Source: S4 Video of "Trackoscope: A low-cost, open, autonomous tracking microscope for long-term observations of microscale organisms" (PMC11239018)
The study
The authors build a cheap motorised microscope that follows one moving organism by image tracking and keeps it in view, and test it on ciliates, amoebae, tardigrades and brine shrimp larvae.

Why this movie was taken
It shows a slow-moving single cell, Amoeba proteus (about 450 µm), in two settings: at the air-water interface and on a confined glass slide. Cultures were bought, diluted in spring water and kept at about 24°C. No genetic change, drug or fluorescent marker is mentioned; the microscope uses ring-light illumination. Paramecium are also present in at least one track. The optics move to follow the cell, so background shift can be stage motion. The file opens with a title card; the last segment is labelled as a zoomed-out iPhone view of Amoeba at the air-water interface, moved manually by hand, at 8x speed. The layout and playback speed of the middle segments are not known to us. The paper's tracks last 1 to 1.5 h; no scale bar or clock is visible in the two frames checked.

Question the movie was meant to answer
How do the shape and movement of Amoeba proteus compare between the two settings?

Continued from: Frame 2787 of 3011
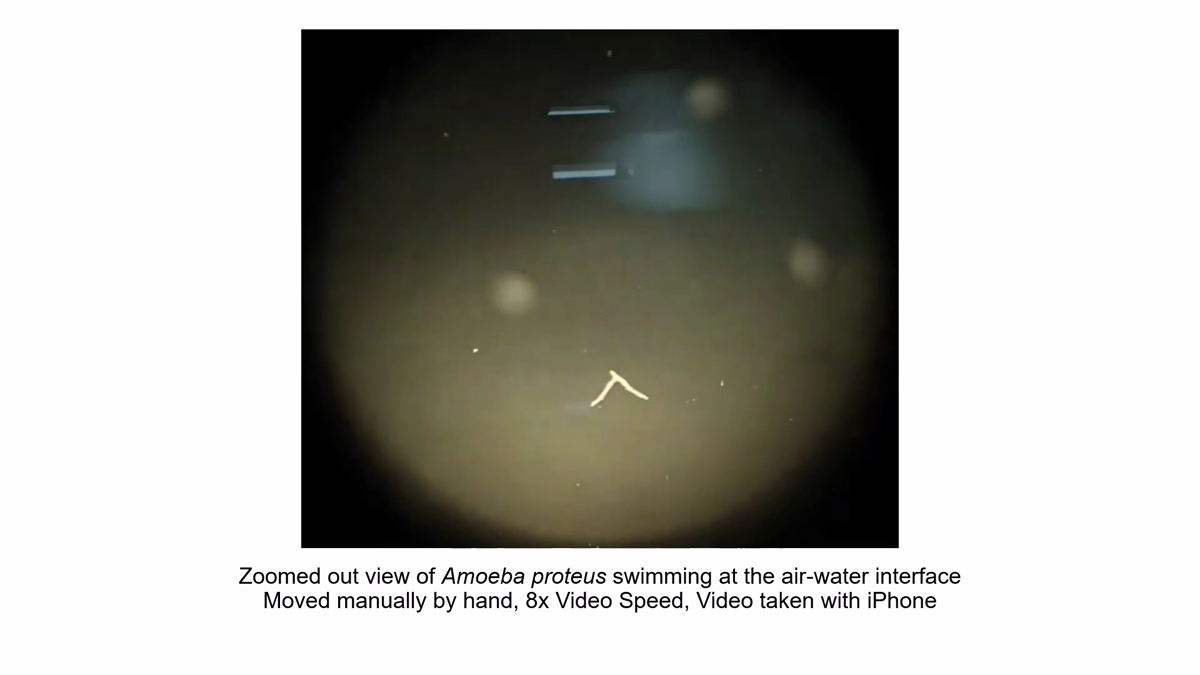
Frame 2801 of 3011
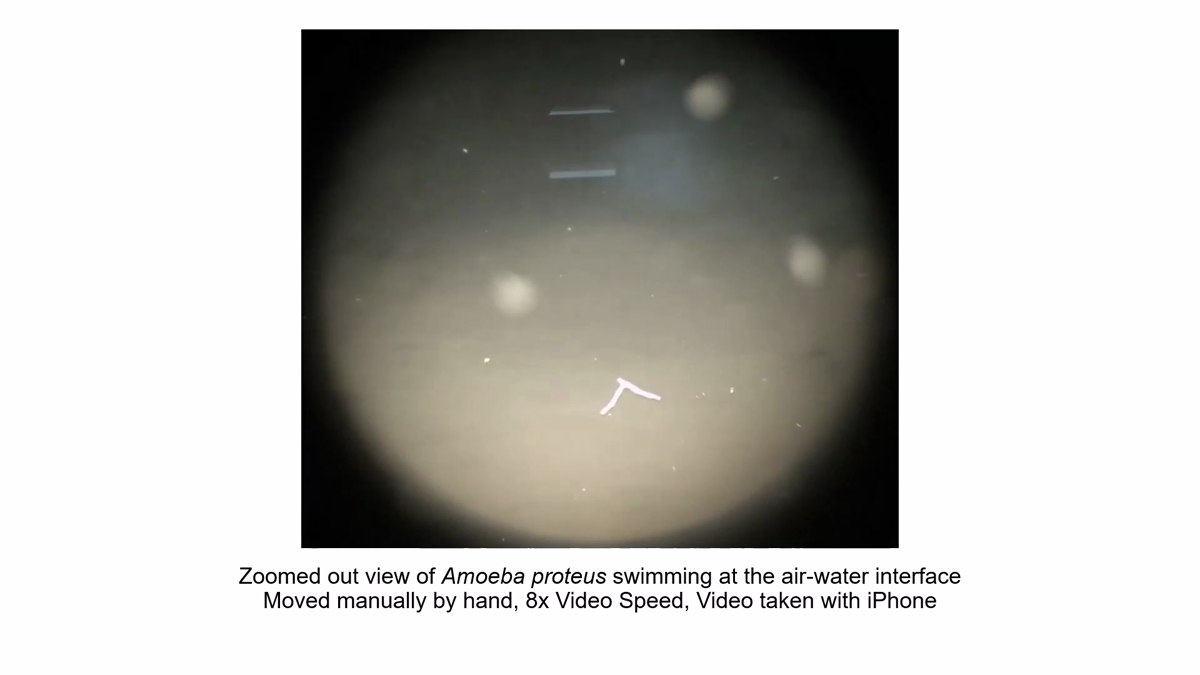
The amoeba keeps its two-pronged form while its surroundings carry it. The interval is only about 4 s (8x, assumed 30 frames per second), so extension at 2–3 µm/s would move the tips by about 10 µm, too little to resolve here. Both prongs keep nearly equal lengths and the trunk remains a small stub, so neither outlet has visibly captured the endoplasm. The cell's disappearance and thicker look are overexposure.

Cell and nearest particles first shift sideways by almost half a prong length, then partly back with a slide toward the prong side. The round marks stay put, so water or the surface film moving relative to the dish is likelier than a hand movement, and no crawling is detectable.

The cell also turns by roughly 10°, one prong perhaps slightly more than the other, while a particle pair spanning it hardly rotates. A local eddy or tilt could do this, or the prongs may flex where they join the stub.

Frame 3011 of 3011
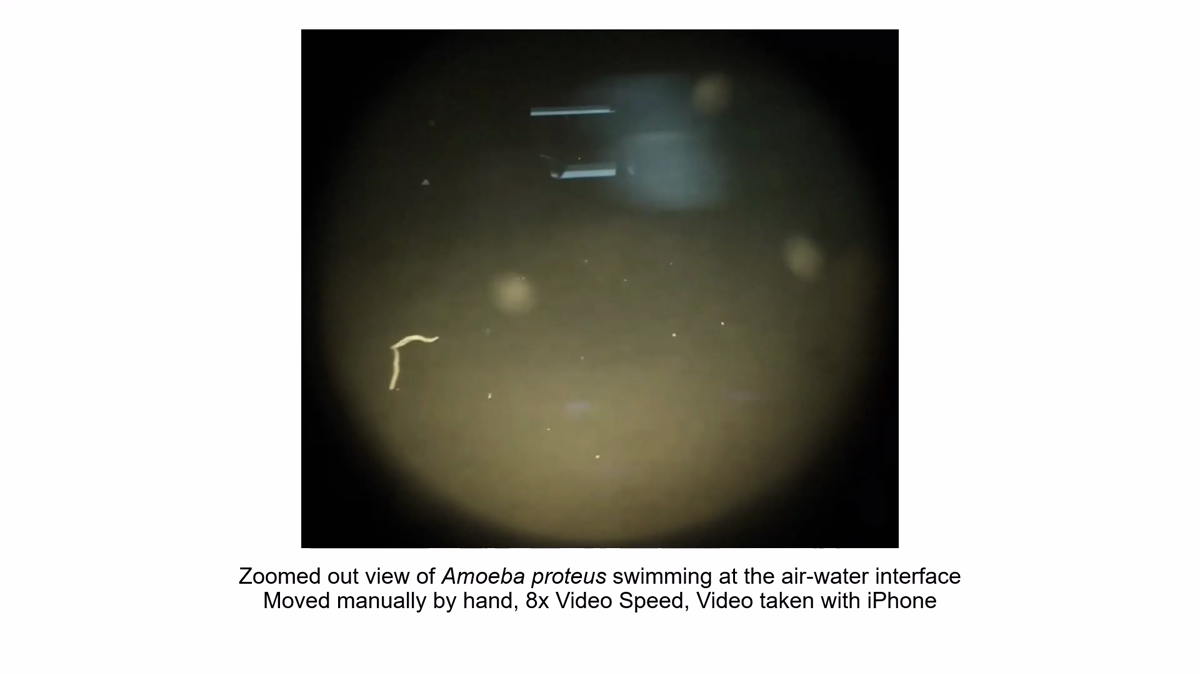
The amoeba keeps both outlets open and reshapes itself while the water carries it. Over about 56 s (8x, assumed 30 frames per second), the trunk shrinks to a barely visible nub. One prong lengthens by perhaps a fifth and bends into an arch, while the other lengthens less, so the endoplasm may be starting to favour the arched prong, though thinner exposure blurs that comparison.

The angle between the prongs opens from about 105° to 120°, then eases back as the arched prong bends. Both turn by about 30° in the same sense, so most of this is the whole cell turning. The particles rotate by only a few degrees, so the turn is not shared with the wider water; very local flow, tilting or the cell's own shape change could cause it.

The cell drifts more than four of its original body lengths, about 2 mm, past stationary dish marks. That is roughly 35 µm/s, more than twice the plotted interface average. Particles largely follow; the cell's remaining offset from them is about a tenth of a body length, so any crawling is slight.

Together, the recordings show repolarisation in both settings; interface travel appears mostly borrowed from the water, whereas the slide cell's pace and direction fit crawling.

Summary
*Amoeba proteus* moves by streaming fluid endoplasm through a gelled ectoplasmic tube. From other work, cortical contraction drives the stream, and adhesion turns it into travel. These movies resolve shape, not flow or force.

In the one-hour paired recordings (frame 92 to about 1775), the slide cell repeatedly branched, contracted and re-extended. Losing pseudopods moved from its front to its rear and shrank there, so polarity outlasted them. Near 37–40 min it steered by growing a new pseudopod beside its old front. The interface cell began as a cylinder, formed a cup-like ring at about 21 min (frames 679–703), contracted to about 300 µm near 36 min, and was a smooth cylinder again by 54 min.

The separate iPhone recording (frames 1777–3011, about 5.5 min at 8x, assuming 30 frames per second) shows an interface amoeba as an unbranched rod for nearly 2 min. A side pseudopod then opened and shifted up the body (frames 2173–2329). One end forked by about 2.9 min (frame 2413), and by 4.5 min (frame 2787) the trunk had shrunk to a stub as two prongs lengthened. Neighbouring particles shared almost all its travel.

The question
The movie answers partly. The slide cell was branched more often, with an irregular outline in about half the frames against about a quarter for the interface cell, and it was shorter. Interface cells held a single axis for longer but could also branch (frames 848, 1226, 1772, 2173–3011), so shape differs in tendency rather than kind. The slide cell followed a path of about 7–10 mm, 2–3 µm/s, in directions matching its own front; crawling A. proteus averages 3–6 µm/s elsewhere (PMC6841717). The interface track covers roughly 50 mm, about 15 µm/s, too fast for ordinary crawling, yet ends only 9.5 mm from its start. In the iPhone view, cell and particles moved together past stationary dish marks, at times at about 100 µm/s, so water carries this cell; hand movements are separable because the marks then jump too. "Swimming" is therefore not demonstrated. With one cell per setting in the paired comparison, an unspecified iPhone cell, and no resolved streaming or adhesion, the cause of the difference remains open.

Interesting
1. Interface cells may treadmill in place. In the iPhone cell, a side branch moved about 190 µm along the body in 42 s (frames 2173–2329), then the trunk emptied into two prongs (frames 2444–2787). Meanwhile the consumed end stayed level with a nearby speck. A branch in the paired interface cell shifted likewise, at just under 2 µm/s (frames 1705–1771). This could mean that streaming and wall turnover continue without traction, producing little travel. I am confident of the shape changes, less so of the mechanism; tilt could contribute and the speck may be tethered. Tracking surface beads and internal granules on adhesive and non-adhesive surfaces would test it.

2. The paired interface cell's plotted travel fell to about 2–3 µm/s for roughly 12 min, from about the time its cup-like ring formed until near its re-extension, and was mostly about 15–20 µm/s before and after. Feeding, sinking or attachment could have held a compact cell, or the current may have slackened. My confidence in the coincidence is moderate, in any cause low. Recording drifting beads beside feeding and non-feeding cells would separate these.

3. Interface cells may gain long-distance dispersal by drifting, while an elongated body exposes more surface to flow. Drift is well supported; a dispersal benefit is speculation. Passive beads beside living and immobilised amoebae, in still and gently flowing water, would measure the cell's own contribution.

